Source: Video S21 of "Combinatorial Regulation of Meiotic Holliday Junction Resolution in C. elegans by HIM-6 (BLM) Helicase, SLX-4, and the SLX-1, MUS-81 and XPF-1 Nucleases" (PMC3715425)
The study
The authors combine mutations in several DNA-cutting enzymes (nucleases), a scaffold protein and the HIM-6 helicase (the worm version of BLM), and test what these proteins do to DNA recombination intermediates in meiosis, using genetics, fixed-cell imaging and live imaging.

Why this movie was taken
It is one of a set that follows chromosomes live in wild-type, single-mutant and double-mutant embryos. This one is the double mutant lacking the nuclease MUS-81 and the helicase HIM-6. The only marker is histone H2B fused to GFP (his-11::GFP; label "GFP-Histone"), shown in white, which reports chromosomes and other chromatin. A single embryo, dissected from the mother and mounted on an agarose pad, is filmed by widefield microscopy; the paper says time-lapse imaging was focused on a single plane. One panel; the printed clock runs from 0' 00" to 37' 30", about 30 s per frame. The caption gives the period as meiosis I and II; the study also followed the first mitotic division of the embryo. No scale bar is seen in the frames supplied.

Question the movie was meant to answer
How do the chromosomes move and separate during these divisions when both MUS-81 and HIM-6 are missing?

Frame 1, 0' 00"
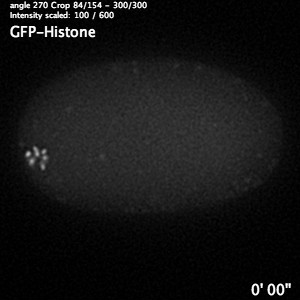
This is a newly fertilised C. elegans egg finishing female meiosis, with H2B-GFP marking its chromatin. Normally, six homologue pairs, each joined by a crossover, enter meiosis I as six compact bivalents. A spindle without centrosomes holds them near the cortex, usually at the future anterior end. Homologues separate at anaphase I and sister chromatids at anaphase II; each division discards one set into a polar body, and the remaining set forms the oocyte pronucleus. Clean separation requires recombination intermediates such as Holliday junctions to have been resolved first. MUS-81 can cut such joint molecules, while HIM-6, as a BLM-family helicase, is thought to help process them. Without both, some DNA links might persist, so the test is whether chromosomes part freely or stay tethered when the spindle pulls.

The egg is probably in prometaphase or metaphase I: about six condensed, separate bodies lie in a loose cluster by the cortex at one end, matching the expected bivalent number, though a single plane could hide or merge some. The chromosomes have not separated into two sets, and no threads are evident between them. Any links inside a bivalent would not show yet. Sperm chromatin is not clearly identifiable, perhaps being out of focus or poorly labelled.

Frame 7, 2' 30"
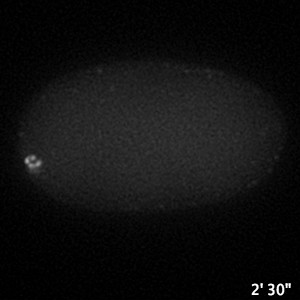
The chromosomes are gathering into a tighter group, probably as the acentrosomal spindle finishes congressing and aligning the bivalents for anaphase I. The loosely scattered bodies shift relative to one another over successive half-minutes, and by 2' 30" they form a smaller ring with a dim centre, still beside the cortex. In wild-type worm oocytes, metaphase I bivalents often form a rosette when the spindle is viewed end-on, so this ring may be an aligned plate seen along the spindle axis. Spindle shortening and rotation, which normally precede anaphase I, could also contribute, but the spindle is unlabelled.

Some chromatin beside the ring is blurred, so part of the set may lie out of focus and the tightening may be partly a change of view. No two separating sets are visible. Congression thus appears possible without MUS-81 and HIM-6, but it does not test for persistent DNA links; pulling homologues apart will.

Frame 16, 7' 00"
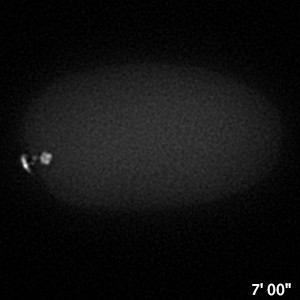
The oocyte has entered anaphase I, and its spindle is drawing the chromosomes into two sets, but some chromatin spans the gap from the start. The ring persists through 4' 00", loosens at about 4' 30", and by 5' 00" has become a flat cortical set, probably bound for the first polar body, and an inner set, with faint strands and a dot already between them. The gap then widens and the inner set compacts into a clump. Because they part roughly perpendicular to the cortex, the spindle has probably rotated if the earlier ring was an end-on plate; alternatively, its later dim centre was partly the opening gap.

The strands dwindle to a faint body beside the cortical set at 6' 30" and weak spots in the gap at 7' 00". Bulk separation therefore proceeds without MUS-81 and HIM-6, but not as cleanly as in the study's wild-type movie, where this gap stays clear. Unresolved joint molecules could tether homologues. Lagging univalents could look similar: HIM-6 loss alone reduces crossovers (PMC6007928), and the him-6 single-mutant movie also shows chromatin strung between the sets. One plane cannot show a continuous bridge.

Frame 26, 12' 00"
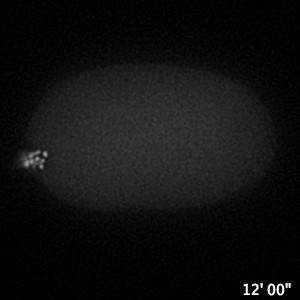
The oocyte has left anaphase I and is probably assembling its meiosis II spindle, with the retained chromosomes individualising beside the cortex. At 7' 30" a compact rod of chromatin lies in the gap near the inner set, and at 8' 00" a beaded strand reaches from the inner set toward the now blurred cortical set. By 8' 30" such a rod lies against the inner clump, which is drawn out toward the cortex, and the gap has closed. Chromatin that rejoins the inner set fits a lagging chromosome at least as well as a stretched DNA bridge. Cortical anchoring of the new spindle normally keeps this set near the surface; recoil of a persistent DNA link might add to that.

By 9' 00" the clump has opened into separate bodies, which form a ring at 9' 30", fitting prometaphase II without an intervening interphase. From 10' 30" to 12' 00" the cluster shows more small bodies than the six dyads expected. Chromatin of the first polar body probably overlaps them, but univalents, early sister separation or broken fragments are possible; oocytes of this genotype are known to contain small chromosome fragments (PMC3715453). Polar body extrusion itself cannot be confirmed without a membrane marker.

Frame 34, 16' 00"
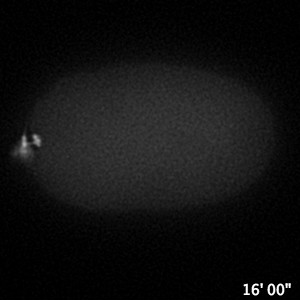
The oocyte has entered anaphase II, and a chromatin link still joins the two separating sets. The retained chromosomes cluster beside the cortex until 14' 00", tighten at 14' 30" into a ring that is already opening, and by 15' 00" have become two parallel bars with a strand between them. At 16' 00" the inner set is more compact and a thin thread still reaches the cortical set, which also sends out a fine spike along the cortex.

Sister chromatids should part here once cohesin is cleaved. The thread could be an unresolved joint molecule between sisters, or a homologue link carried over from meiosis I; a lagging chromatid or entangled DNA could look similar. The spindle can evidently separate most chromatin without MUS-81 and HIM-6, but less cleanly than in the study's wild-type movie, where the anaphase II gap stays clear.

The compact body at 12' 30" is probably first polar body chromatin. Because roughly eight or nine bodies remain beside it at 13' 30", my earlier overlap explanation looks weaker; univalents, resolved sister chromatids or fragments become likelier. The him-6 single-mutant movie also shows about eight bodies here, so the excess need not reflect losing both proteins.

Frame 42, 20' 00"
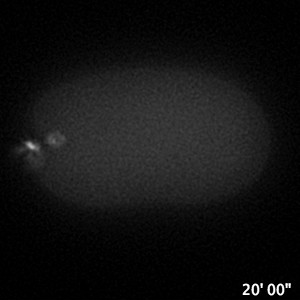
The egg has finished anaphase II and is turning the retained chromatids into an oocyte pronucleus. The inner set moves away from the cortical set, trailing a thin chromatin link that is still visible at 17' 30" and faintly at 18' 00", but not at 18' 30". The link therefore lasted through most of the separation. It may have been cut by remaining nucleases, snapped under spindle tension or severed by polar body cytokinesis; it could also have thinned below detection or left the focal plane.

From 18' 30" the inner set loosens, and by 20' 00" it is a larger, dimmer, rounded body with a paler centre. This fits chromatin decondensing as a nuclear envelope reforms, so exit from meiosis is not blocked by the earlier link. The cortical set stays compact, probably as second polar body chromatin. The diffuse mass beside it is probably the first polar body out of focus, although missegregated chromatin decondensing inside the egg is possible.

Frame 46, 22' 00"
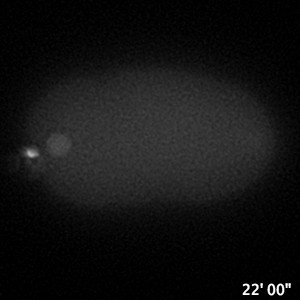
The egg is building its two parental pronuclei. At the meiotic end, the retained oocyte chromatin keeps decondensing inside what is probably a newly sealed envelope. It still has clumps at 20' 00" and 20' 30", but by 22' 00" it is a smooth, even disc about a third wider. Nuclear import normally drives such swelling, spreading the same H2B-GFP through more volume, which would explain the dimming. The earlier bridge has evidently not stopped most chromatin from forming one rounded pronucleus. No separate small nucleus is clear beside it, though one plane could miss one, and DNA damage would not show.

At 21' 00" a faint round body appears at the opposite end, probably the sperm pronucleus; it is weaker at 21' 30" and lost by 22' 00", likely leaving focus. The putative second polar body chromatin stays compact. The diffuse mass beside it fades without becoming a distinct nucleus, so its identity stays open.

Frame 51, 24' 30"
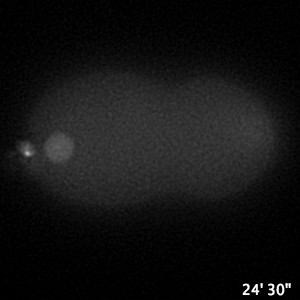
The zygote has begun reshaping its cortex while its oocyte pronucleus keeps growing. A shallow furrow appears around the egg's middle by about 23' 30" and is clearest at 24' 30". It is probably the pseudocleavage furrow and not cytokinesis, because the pronucleus is still round and has not migrated to meet its partner. In wild-type zygotes, the sperm centrosome triggers actomyosin flow toward the anterior, setting up PAR polarity and this temporary furrow. Polarisation therefore probably proceeds despite the earlier chromatin bridges, though cortical proteins are unlabelled.

The pronucleus widens by roughly a fifth and becomes brighter against the cytoplasm. Swelling alone would dilute H2B-GFP, so the nucleus is probably importing more from the maternal pool, perhaps as it replicates its DNA; refocusing could contribute. A faint haze at the opposite end at 24' 30" may be the sperm pronucleus out of focus. The polar body chromatin blurs and returns, with no new link to the pronucleus.

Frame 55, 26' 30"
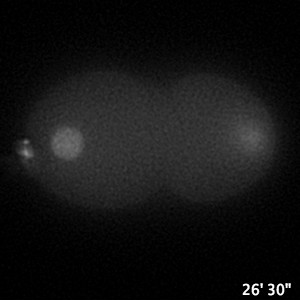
The zygote is continuing to polarise, and its oocyte pronucleus may be starting to migrate. The furrow deepens on both sides and shifts slightly toward the meiotic end, fitting a pseudocleavage furrow at the edge of an expanding, less contractile posterior cortex. The oocyte pronucleus edges inward from the polar body chromatin, with the largest step, about a fifth of its diameter, between 26' 00" and 26' 30". In wild-type zygotes, cytoplasmic flow and then dynein on sperm-aster microtubules drive this movement. No chromatin link visibly holds the pronucleus to the polar body.

The pronucleus also widens by about a tenth and brightens, consistent with continued H2B-GFP import. No discrete chromosomes are visible, so condensation for mitosis is not yet evident. The haze at the opposite end strengthens steadily, supporting a sperm pronucleus that is gaining H2B-GFP, moving toward focus, or both. The polar body chromatin resolves into at least two spots, possibly separate chromatids or two polar bodies overlapping.

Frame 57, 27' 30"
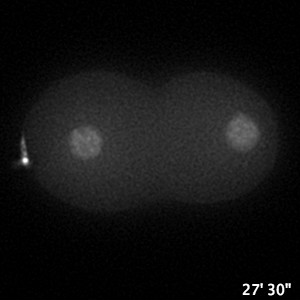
The oocyte pronucleus is now clearly migrating toward its partner, and its chromatin is probably starting to condense for the first mitosis. It moves inward by more than half its diameter, faster in the second half-minute than in the first. That acceleration fits a handover from slow cytoplasmic flow to dynein pulling along sperm-aster microtubules, as in wild-type zygotes, though neither is labelled. By 27' 30" its smooth interior has become mottled with brighter clumps, as expected in early prophase.

The haze at the opposite end sharpens into a round sperm pronucleus about as large as the oocyte's, confirming its identity; its appearance is mainly a change of focus. It has shifted only slightly inward. The furrow persists but grows shallower on one side, supporting transient pseudocleavage.

The polar body chromatin appears as a bright spot with a tapering strand along the cortex. It may be stretched chromatin joining polar body contents, or a flattened polar body seen edge-on. No strand reaches the pronucleus.

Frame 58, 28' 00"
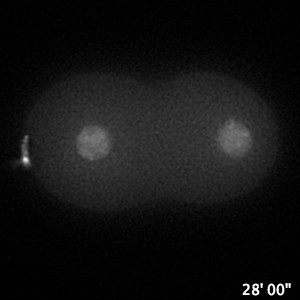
Both parental pronuclei are now moving toward each other, and the oocyte pronucleus has slowed. Each shifts about a quarter of its diameter in this half-minute; the sperm pronucleus leaves the posterior cortex and also moves toward the egg's long axis. In wild-type zygotes, sperm-aster microtubules and dynein bring the pronuclei together, and cytoplasmic flow can contribute. If the egg is about 50 µm long, as is typical, the oocyte pronucleus is moving about 3 µm per minute, against nearly 6 in the previous half-minute. That earlier burst was therefore not the start of a sustained run. Wild-type pronuclei likewise migrate slowly before a fast phase that lasts only tens of seconds (PMC5838244).

Both pronuclei remain mottled, and the sperm pronucleus now shows a few brighter clumps, consistent with prophase condensation in both, though focus affects this texture. The furrow relaxes visibly, as pseudocleavage should. The polar body strand looks more beaded, possibly several chromatin pieces, and remains at the cortex.

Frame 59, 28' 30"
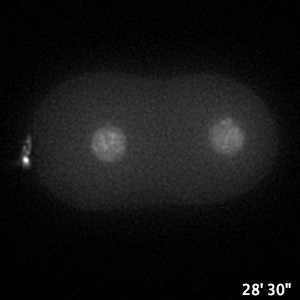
The oocyte pronucleus has sped up again and is now covering most of the distance to its partner. It travels a little under half its diameter in this half-minute, while the sperm pronucleus moves about half as far toward it. Assuming a 50 µm egg, the oocyte pronucleus is moving at roughly 6 µm per minute, about double the previous interval. This fits the approach to the fast phase, when dynein pulls the oocyte pronucleus along sperm-aster microtubules, though one step at a speed already seen a minute earlier cannot exclude cytoplasmic flow.

Chromatin in both pronuclei is more coarsely clumped, with short thread-like pieces in the oocyte's, strengthening the case for prophase condensation before the pronuclei meet. The furrow has almost gone on one side and is shallow on the other.

The polar body chromatin now shows two thin, beaded strands beside the bright spot, perhaps a loop or separate pieces. The egg margin seems to draw back from it, fitting extruded material, and no strand follows the moving pronucleus.

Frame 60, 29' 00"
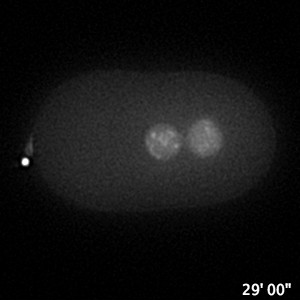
The oocyte pronucleus has made its fast run and nearly met its partner, strengthening the case for dynein pulling it along sperm-aster microtubules. It crosses about one and a half of its own diameters in this half-minute, while the sperm pronucleus comes forward by roughly two-thirds of one. Assuming a 50 µm egg, that is about 22 and 9 µm per minute, so the oocyte pronucleus is moving more than three times faster than before. Acceleration as it nears the asters is typical in wild-type zygotes. Only a narrow gap remains, in the posterior half, as expected for this meeting. No chromatin thread trails behind, so no visible tether to the polar body restrains it.

Oocyte chromatin now shows distinct bright clumps and short threads, fitting advancing prophase; the sperm pronucleus looks smoother, perhaps because of focus. The furrow has almost vanished without dividing the cell, confirming pseudocleavage. Polar body chromatin remains outside as a compact spot beside a fainter wedge.

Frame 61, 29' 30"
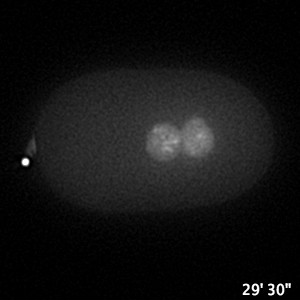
The two pronuclei have met, ending the oocyte pronucleus's fast run. It stays almost in place while the sperm pronucleus closes the remaining gap, advancing about a quarter of its diameter, or roughly 3 to 4 µm per minute in a 50 µm egg. The stop probably reflects arrival at the sperm asters, where dynein has no microtubule length left to reel in. The sperm pronucleus's advance toward mid-egg may be the start of centration, but one step cannot show this. The pronuclei touch without visibly flattening and remain distinct, so their envelopes are probably still intact.

The oocyte chromatin forms longer bright threads near the contact face, fitting prophase condensation. The sperm chromatin remains smoother apart from one bright spot. The same contrast appears in the study's wild-type and single-mutant movies, so it is unlikely to come from losing these proteins; a normal difference in packaging or timing, or focus, could explain it. The furrow is gone, and the polar body chromatin is essentially unchanged. Earlier bridges have not prevented meeting, but mitotic segregation is untested.

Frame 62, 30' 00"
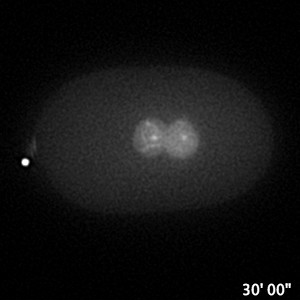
The joined pronuclei are now being carried back toward the middle of the egg, which supports the suggestion that the sperm pronucleus's last step began centration. The oocyte pronucleus reverses direction, and both pronuclei move anteriorly by about two-fifths of a diameter, roughly 6 µm per minute in a 50 µm egg. Because they move together, the asters probably carry them as one complex; in wild-type zygotes, dynein pulling on aster microtubules drives this. The line between the pronuclei tilts by only about ten degrees, so rotation of the centrosome axis cannot be judged without labelled asters.

The gap between the pronuclei closes into a broader contact, but a notch on each side and diffuse H2B-GFP within each suggest that the envelopes remain largely intact. Oocyte chromatin forms curved threads and a bright spot, fitting prophase; the sperm chromatin keeps its bright spot but stays smoother. The polar body's compact spot is unchanged, while its wedge dims, perhaps with focus.

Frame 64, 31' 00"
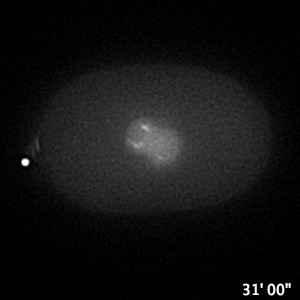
The joined pronuclei have reached mid-egg while turning, so centration is nearly complete and rotation of the nucleus-centrosome complex has probably begun. Their shared midpoint moves anteriorly at about 3 µm per minute, assuming a 50 µm egg, slower than in the previous interval. The line between them tilts by roughly ten degrees in each half-minute, always the same way, which makes rotation likelier than the single earlier step did. In wild-type zygotes, dynein pulls on aster microtubules to turn the centrosome pair onto the anterior-posterior axis; here the centrosomes are unlabelled.

The pronuclei press closer, and their contact broadens until the boundary is hard to see, although one could be tilting over the other. H2B-GFP remains concentrated throughout both, so complete envelope breakdown is not evident. Oocyte chromatin appears as short, bright rods near the nuclear edge, while the sperm's bright spot gives way to a thin streak. These fit prophase chromosomes shifting through the focal plane, and no metaphase plate has formed.

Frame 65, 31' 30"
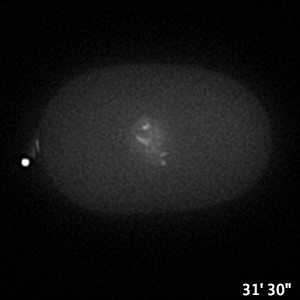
The zygote's pronuclear envelopes have become leaky, marking the start of envelope breakdown and entry into prometaphase of the first mitosis. The unbound H2B-GFP that filled both pronuclei drops to a faint haze within this half-minute, while condensed chromosomes stay sharp, so soluble histone has probably escaped into the cytoplasm. Simple loss of focus would have blurred the chromosomes too. In wild-type zygotes, pore complexes disassemble and permeability rises before the lamina is fully lost, so remnants may still surround the chromosomes.

Two rods remain in the oocyte-derived region, and a short rod and a dot lie in the sperm-derived region; most of the twelve expected chromosomes must be out of plane or too faint. The parental sets remain apart and no plate has formed. The line between them now lies closer to perpendicular to the egg's long axis, supporting continued rotation that would align the spindle along that axis, although the fading outlines make the angle approximate.

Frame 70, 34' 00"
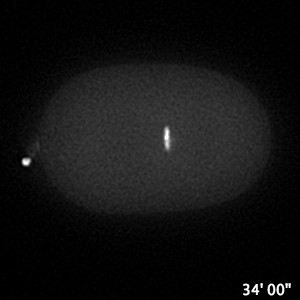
The zygote has completed envelope breakdown and assembled its first mitotic spindle, aligning the maternal and paternal chromosomes on one metaphase plate. By 32' 00" the remaining nuclear haze is gone, leaving two loose chromosome groups; by 32' 30" they form an uneven line with faint stragglers on its anterior side. The line straightens, shortens slightly and becomes a compact bar by 34' 00". Worm chromosomes are holocentric, so kinetochores along their length normally favour such a flat plate. Its near-perpendicular position indicates a spindle along the egg's long axis, confirming the expected rotation.

From 33' 00" to 34' 00" the plate moves about 3 µm posteriorly in a 50 µm egg, faster in the first half-minute. In wild-type zygotes, stronger PAR-dependent cortical pulling at the posterior shifts the spindle this way, supporting successful polarisation. No chromosome is visibly stranded in this plane, so congression works without MUS-81 and HIM-6; anaphase must still test for bridges.

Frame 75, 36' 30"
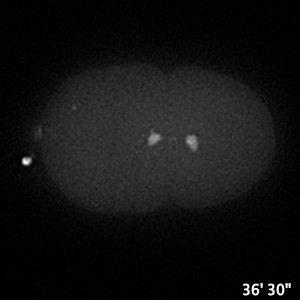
The zygote has passed through its first mitotic anaphase and begun cytokinesis, but a thin chromatin bridge spans the separating sister sets. The plate splits evenly into two bars by 34' 30". Assuming a 50 µm egg, the sets are about 3 µm apart then and roughly 8 µm apart by 36' 30", with separation slowing. The posterior set swings sideways at 35' 30" and back by 36' 00", fitting the spindle rocking that uneven cortical pulling causes in wild-type zygotes.

Faint material projects between the sets from 35' 00", becomes a beaded thread at 36' 00", then fades to fragments. It may be stretching, breaking or leaving focus. Its DNA could be an unresolved meiotic link or damage carried into mitosis, or incompletely replicated DNA, since both missing proteins also help resolve replication problems.

Both sets swell and dim, probably as chromatin decondenses. A furrow starts at 36' 00" and deepens between them, so the bridge has not prevented its ingression.

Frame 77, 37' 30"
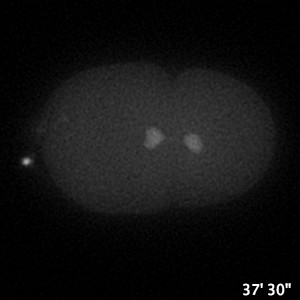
The zygote is in telophase, rebuilding daughter nuclei while a faint chromatin link still runs through the plane where it is dividing. Both sister sets become broader, dimmer and smoother, fitting decondensation and nuclear reassembly. This is already visible at 37' 00", when the polar body spot is still sharp, so the slight defocus at 37' 30" is not the main cause. The sets are equal in size at 37' 00" and the anterior one is slightly larger at 37' 30", perhaps the start of the larger AB nucleus, though focus could contribute.

The sets stop parting at roughly 8 µm in a 50 µm egg. In the study's wild-type and single-mutant movies, sets at a similar stage of decondensation are still moving apart and the gap is clear or nearly so. A link that resists elongation therefore becomes a more likely cause than anaphase simply ending, although each is one embryo. The anterior set tapers toward its partner at 37' 00" and 37' 30", with faint material in the gap, which also fits tension on a bridge better than simple debris.

The furrow deepens, mainly on one side, but remains incomplete. Without MUS-81 and HIM-6, bulk chromatin separates at all three divisions, yet chromatin lies between the sets each time; the movie ends before this last link's fate is known.

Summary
A newly fertilised C. elegans egg discards chromosome sets in two meiotic divisions, then unites the parental genomes for mitosis. At 0' 00" about six chromosome bodies, probably bivalents, lie beside the cortex. The acentrosomal spindle, inferred because it is unlabelled, gathers them into a ring by 2' 30" and separates two sets by 5' 00", with faint strands already between them and a beaded strand at 8' 00". Anaphase II is under way by 15' 00", with a chromatin thread visible until about 18' 00". The retained chromatin then decondenses into a pronucleus (20' 00"), enlarging as it probably imports H2B-GFP. A transient mid-egg furrow, probably pseudocleavage, appears from 23' 30" to 29' 00", suggesting normal polarisation. The pronuclei migrate, meet at 29' 30", move to mid-egg, and lose soluble histone at 31' 30" as their envelopes leak. A metaphase plate is complete at 34' 00" and splits by 34' 30". Faint chromatin remains between the sister sets as cytokinesis begins. At 37' 30" daughter nuclei are reforming, but the furrow is incomplete.

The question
The movie answers partly. Without MUS-81 and HIM-6, chromosomes congress and most chromatin separates in both meiotic divisions and the first mitosis, but chromatin remains between the separating sets each time. The best evidence is the thread from 15' 00" to about 18' 00" in meiosis II and, in mitosis, the beaded thread at 36' 00" with the tapered anterior set at 37' 00" to 37' 30". The meiosis I strands (5' 00" to 8' 00") are weaker evidence, because some of that chromatin seems to rejoin the inner set like a lagging chromosome. In the study's wild-type movie these gaps stay clear. The him-6 single mutant also strings chromatin between its sets in meiosis I, but shows no distinct thread in anaphase II or mitosis; the mus-81 movie shows no mitotic thread. This fits unresolved recombination intermediates, which other work finds accumulating in this double mutant together with chromosome fragments and almost complete embryonic death (PMC3715453). H2B-GFP cannot identify the DNA structure, one focal plane cannot show how each link ends, and single embryos cannot show how often this happens.

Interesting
1. The sister sets stop parting at roughly 8 µm (assuming a 50 µm egg) from 37' 00" to 37' 30", with the anterior one tapering toward its partner, while sets in the wild-type and both single-mutant movies are still moving apart at that stage. A bridge could be resisting elongation. Confidence is moderate to low, with one embryo each. Cutting the bridge with a laser while tracking labelled spindle poles would test for recoil.

2. About eight or nine bodies lie beside the cortex at 13' 30", where six dyads are expected. They could be univalents, prematurely separated sisters, fragments or overlapping polar body chromatin; the him-6 movie also shows about eight, so losing both proteins is not needed for an excess. Confidence in an excess is moderate, but low in its cause. Z-stacks with chromosome-specific FISH, kinetochore and membrane markers would distinguish these.

3. The anaphase II thread is gone by 18' 30", yet a thread appears again in the first mitosis. The backup nuclease LEM-3 sits between dividing nuclei in meiosis II and limits links there (PMC6007928), and it cuts bridges at the midbody in mitosis (PMC5820297). It might have cut the meiotic thread, leaving damage that becomes the mitotic one. Confidence is low, because focus or stretching could hide the first thread. Removing LEM-3 as well, with Z-stacks, would test this.

